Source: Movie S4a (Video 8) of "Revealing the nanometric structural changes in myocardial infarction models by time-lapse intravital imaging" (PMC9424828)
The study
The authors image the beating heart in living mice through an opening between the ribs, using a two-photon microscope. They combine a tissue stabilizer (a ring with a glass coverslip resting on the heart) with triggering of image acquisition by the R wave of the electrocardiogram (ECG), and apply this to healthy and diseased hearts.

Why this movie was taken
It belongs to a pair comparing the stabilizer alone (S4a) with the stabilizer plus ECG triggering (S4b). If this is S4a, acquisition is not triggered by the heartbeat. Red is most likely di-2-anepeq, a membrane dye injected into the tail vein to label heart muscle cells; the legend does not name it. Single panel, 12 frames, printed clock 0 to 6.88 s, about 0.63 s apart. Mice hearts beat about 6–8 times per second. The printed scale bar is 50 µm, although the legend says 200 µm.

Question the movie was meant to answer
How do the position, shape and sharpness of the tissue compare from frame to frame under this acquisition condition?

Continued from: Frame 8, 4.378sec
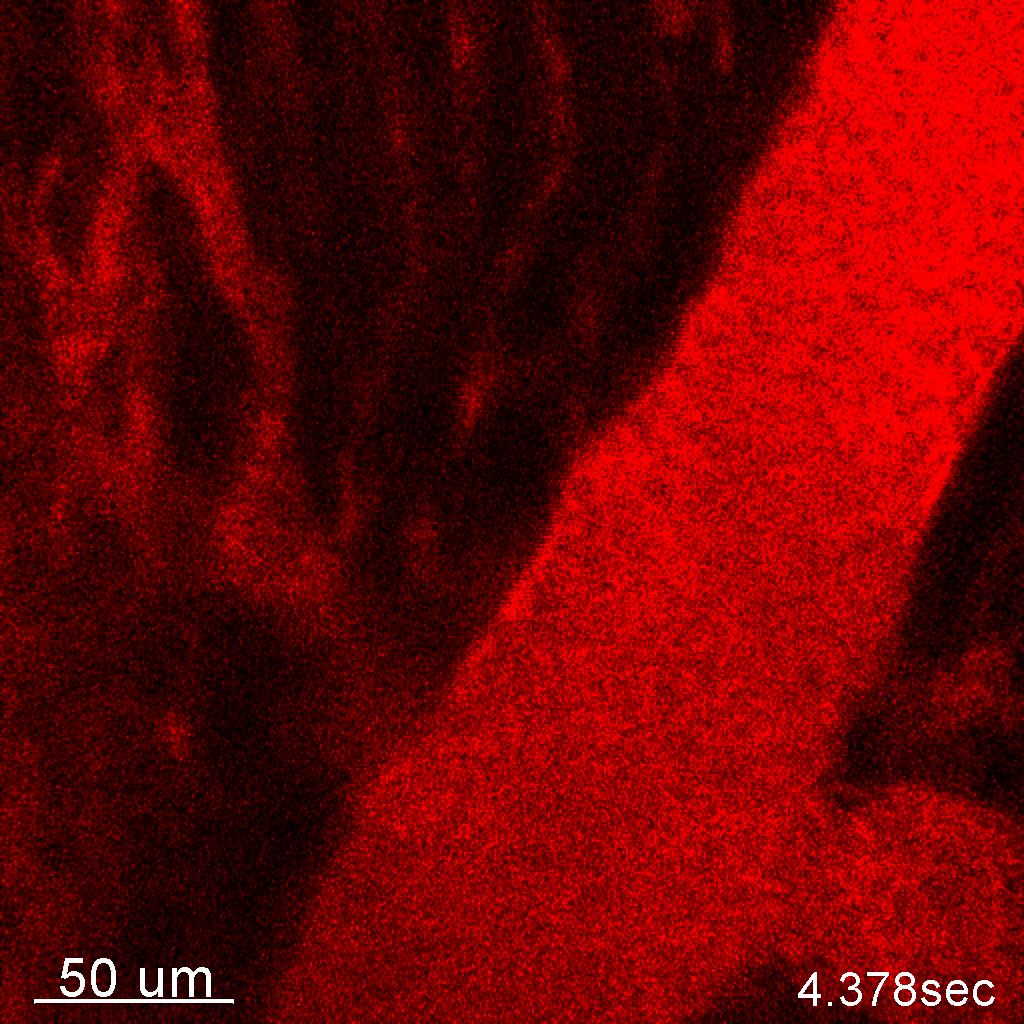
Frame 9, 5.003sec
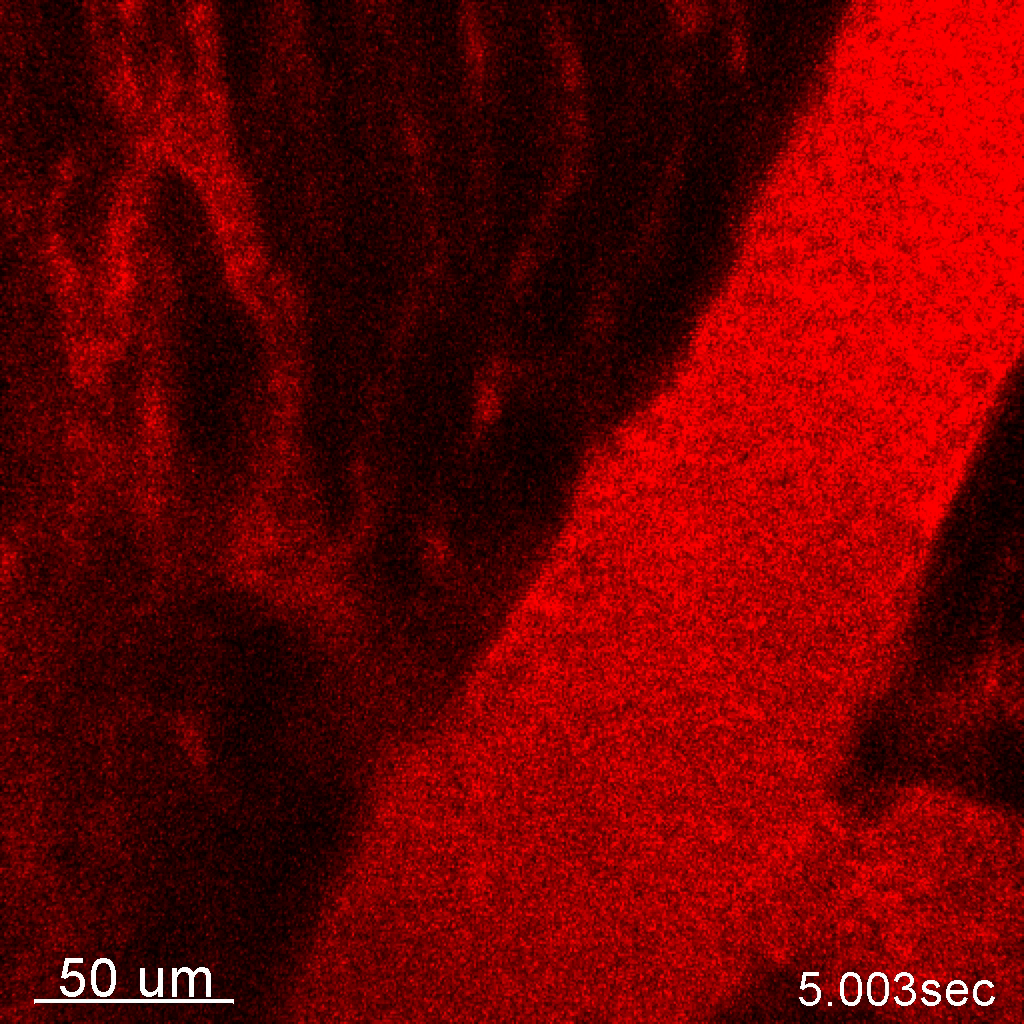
The heart wall has turned around again: nearly all landmarks have moved about 3.5 µm toward the branch side, with only a slight component toward the large vessel's branching end. This further reversal along the vessel supports a recoverable motion there, from contraction, ventilation or both sampled too sparsely to separate. The sideways position, by contrast, is now farther toward the branch side than in any earlier frame, so a slow sideways drift under the ring is not excluded.

The forked strand, the isolated spots and both vessel walls have travelled by similar amounts sideways, and the vessel's calibre is unchanged within its soft edges, so the muscle is again carrying it.

Some shape change remains at the branch corner, where the dark hook persists with a blunter outline, while the step in the opposite wall is unchanged in general form. The fine strands are about as sharp as before, so any change in depth is probably small. A displacement this small still cannot tell untriggered from triggered acquisition.

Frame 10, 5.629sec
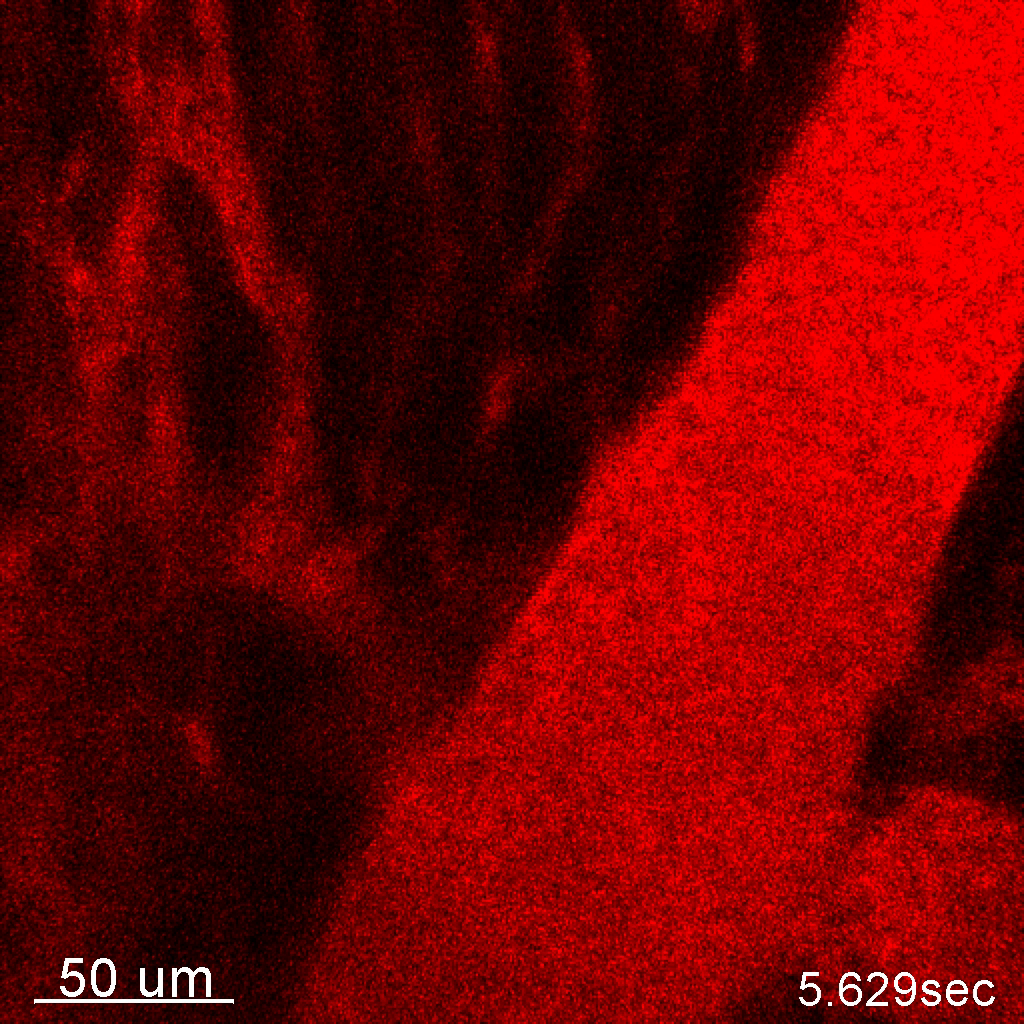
The heart wall is still moving toward the branch side, but by less than in the last interval. The forked strand, both isolated spots and the vessel's walls have shifted about 2-3 µm, with almost no displacement toward or away from the vessel's branching end. The change in the direction of travel suggests the tissue is not simply retracing one straight line, as might happen when contraction and ventilation combine, though frames this sparse cannot show the path between them.

The vessel's two walls have moved by similar amounts where both can be followed, so the muscle is still carrying it without resolvable filling or squeezing. The tissue at the branch corner has moved with the rest, yet its dark hook is shorter, so the hook's change is one of outline and not of extra displacement. Slight strain within the corner, scan timing or a small depth change could do this. One faint spot near the vessel has dimmed while neighbouring strands remain recognisable, so any shift in depth is probably small.

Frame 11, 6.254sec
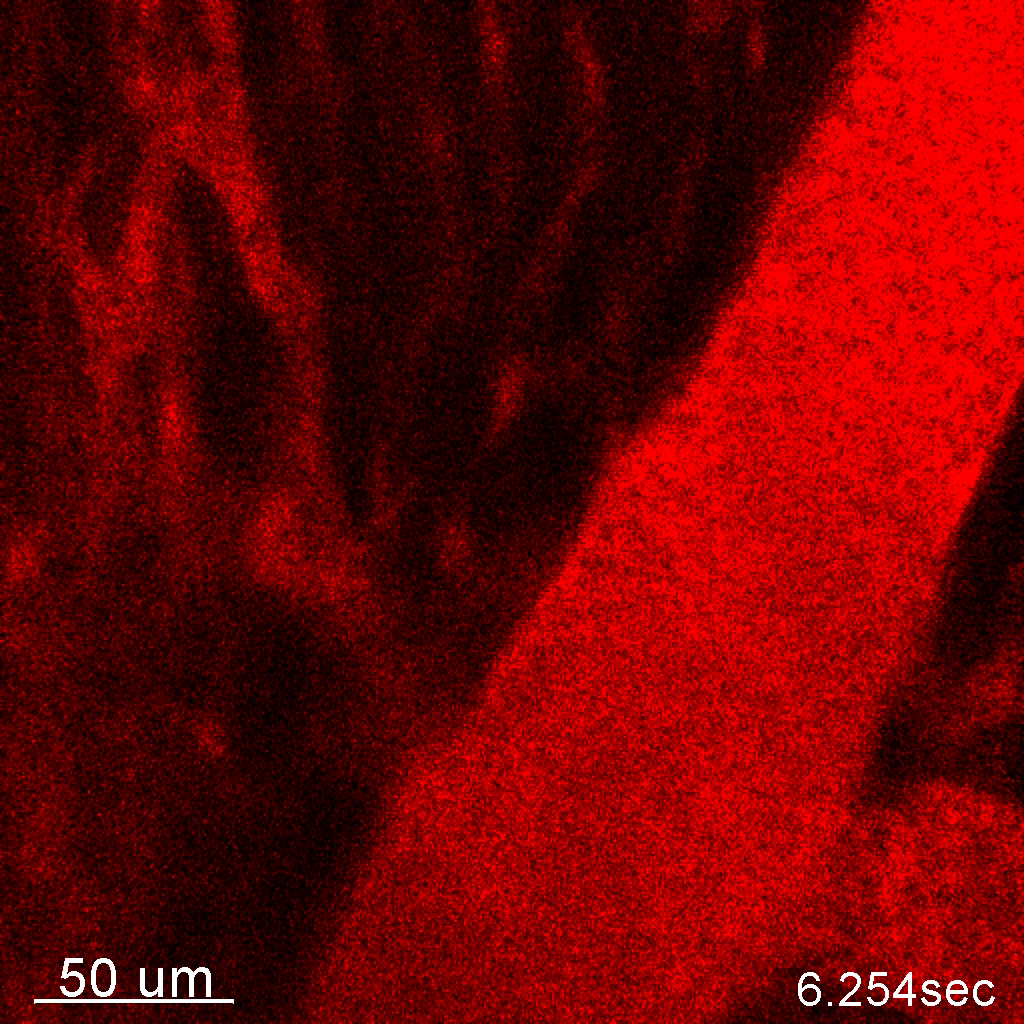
The heart wall is still being carried toward the branch side, for a third interval running. The forked strand, both isolated spots and both walls of the large vessel have moved about 2-4 µm, with little shift along the vessel. Its calibre shows no resolvable change, so the surrounding muscle still seems to be transporting it without visible filling or squeezing.

This persistence means I leaned too far against slippage: the reversals were mainly along the vessel, so a slow sideways slip under the ring could coexist with recoverable motion. Sparsely sampled beats or ventilation could also produce such a run.

The hook at the branch corner has nearly disappeared, while the step in the opposite wall remains. A small second fork beside the main strand is now better outlined, yet the spot farther down has shortened and dimmed. These opposite changes suggest a slight tilt or depth shift, or different motion as each region was scanned, rather than uniform blurring.

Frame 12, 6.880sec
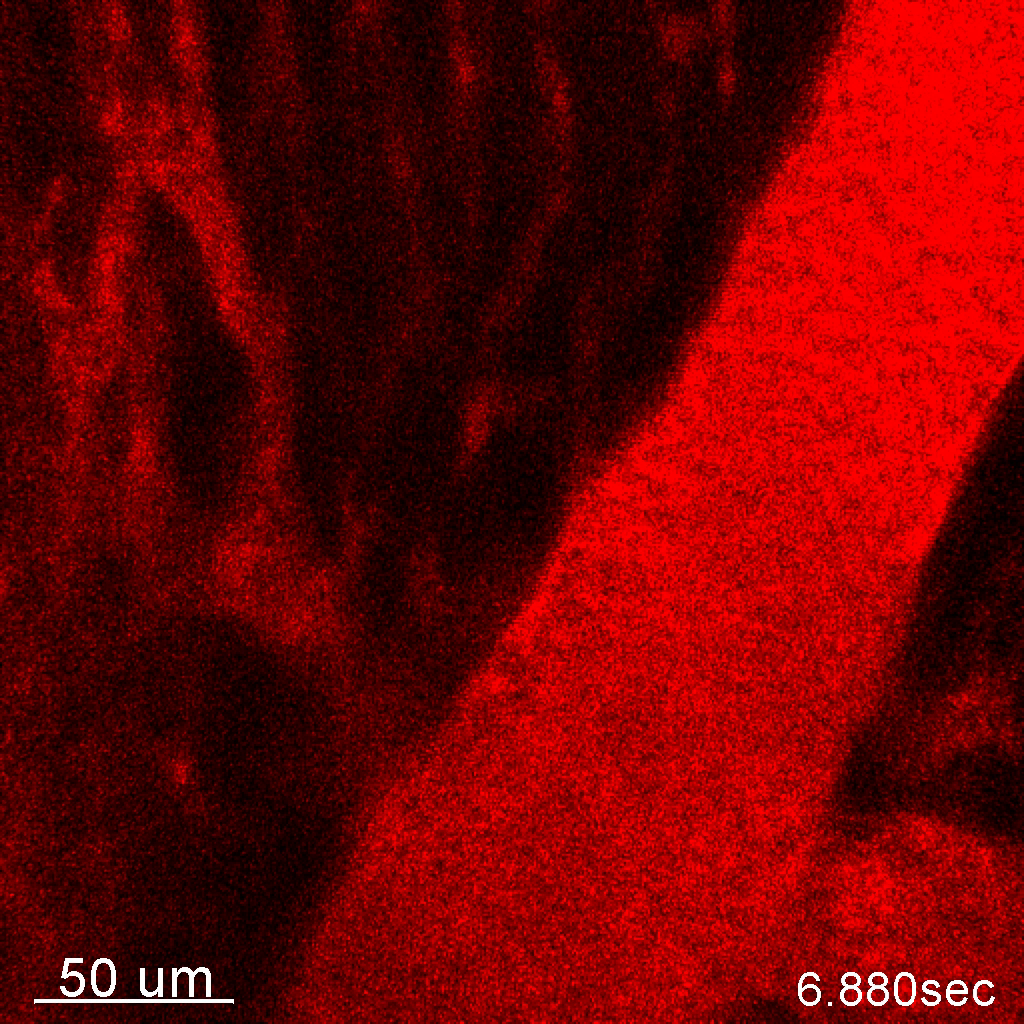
The heart wall has made its largest jump of the movie, about 10.7 µm, nearly as one block: 8 µm away from the branch side and 7 µm toward the large vessel's branching end. The forked strand, the isolated spots and both vessel walls all move by similar amounts, and the vessel's calibre shows no resolvable change, so the muscle is still carrying it. This reverses nearly all of the sideways run of the last three intervals, so the irreversible slip I had reopened now looks less likely than recoverable motion, probably a different phase of contraction, ventilation or both. Along the vessel, however, the tissue has not come home: it lies about 4 µm beyond its starting place, the farthest toward the branching end so far.

The forked strand keeps its shape and edges, and the lower isolated spot is bright and compact again, so position varied far more than sharpness here. The lumen has brightened gradually to about 9% above its level in the first frame, and the strands by about 6%, while the dark muscle has hardly changed. More dye in the blood or a small change in depth could do this.

An abrupt jump between frames fits untriggered sampling, but the wall is not visibly sheared within the frame, as scanning through several strong beats might do. A breath could also cause the jump under ECG triggering.

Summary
The wall of the beating heart carries its coronary vessels with it, while the coverslip ring restrains that movement. The broad, evenly filled band is probably a coronary vessel with dye in its plasma, about 77-84 µm across, and the branching strands beside it are probably capillaries and small vessels, or stained muscle boundaries.

The wall moved as a nearly rigid block. It first shifted about 4.5 µm away from the branch side and the vessel's branching end (0.625 s), then swung back to within about 1 µm of its start (1.250 s). From 1.876 to 3.127 s it crept about 2 µm per frame, toward the branch side and then toward the branching end. At 3.752 and 4.378 s it moved back along the vessel, and from 5.003 to 6.254 s it moved about 8 µm farther toward the branch side. At 6.880 s it jumped about 10.7 µm, reversing nearly all of that sideways run. It ended about 5.5 µm from its starting position, so recoverable motion dominates but some net drift or slip remains possible.

The large vessel's calibre stayed constant within about 2-3%. Roughly 40–55 beats probably passed in 12 frames, so contraction and ventilation cannot be separated.

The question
Position varied most, over about 14 µm sideways and 8 µm along the field's other axis. Shape was largely preserved: different parts of a frame usually shifted alike to within about 0.5 µm, and the vessel step and fork stayed recognisable throughout. Only the branch corner changed, between a hook (0.000, 5.003 s) and a plainer edge (3.752, 6.880 s). Sharpness hardly changed; extra smear of 1-2 µm in the fine strands would have been noticeable.

The restrained heart therefore still moves between frames, but shows little motion within them. In other work, a mouse heartbeat lasts about 120 ms and slower scans suffer distortion inside the frame unless gated (PMC4428079). Its near absence here would fit ECG triggering, or a heart well restrained at this spot. The paper's next movie (file Video9), probably the other half of the pair, shows another field whose tissue often jumps by about 10-40 µm and once leaves the imaged layer. That contrast raises the possibility that this file is the triggered one and the labels are swapped. Different field, magnification and frame interval prevent a firm verdict, and the benefit of triggering cannot be measured.

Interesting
1. The vessel kept its calibre through many probable beats. It may be a vein: in the developing mouse heart the coronary veins form beneath the surface layer and the arteries within the muscle (PMC4124867). The coverslip could also limit its distension, or frames could repeat one phase of the beat. I am fairly sure no large change was captured, but unsure why. Fast line scans across both walls with recorded ECG, airway pressure and varied ring pressure would test this.

2. The branch corner changed shape without following whole-wall displacement: the hook opened at 3.752 s and returned at 4.378 s while the wall kept moving the same way. Branch points may concentrate muscle strain, though depth or scan timing could explain it equally well. Confidence is low; fast, ECG-sorted volumes would separate these.

3. The lumen stayed bright while the muscle remained mostly dark, and over 6.9 s the lumen brightened by about 9% and the strands by about 6%, with the dark muscle nearly unchanged. This fits dye still confined mainly to plasma, perhaps still rising, and supports the strands being vessels; a slow depth or excitation change could also contribute. No streaks from blood cells stand out from the noise. Confidence is moderate for plasma filling. A plasma dextran, labelled red cells and imaging at later times after injection would test it.

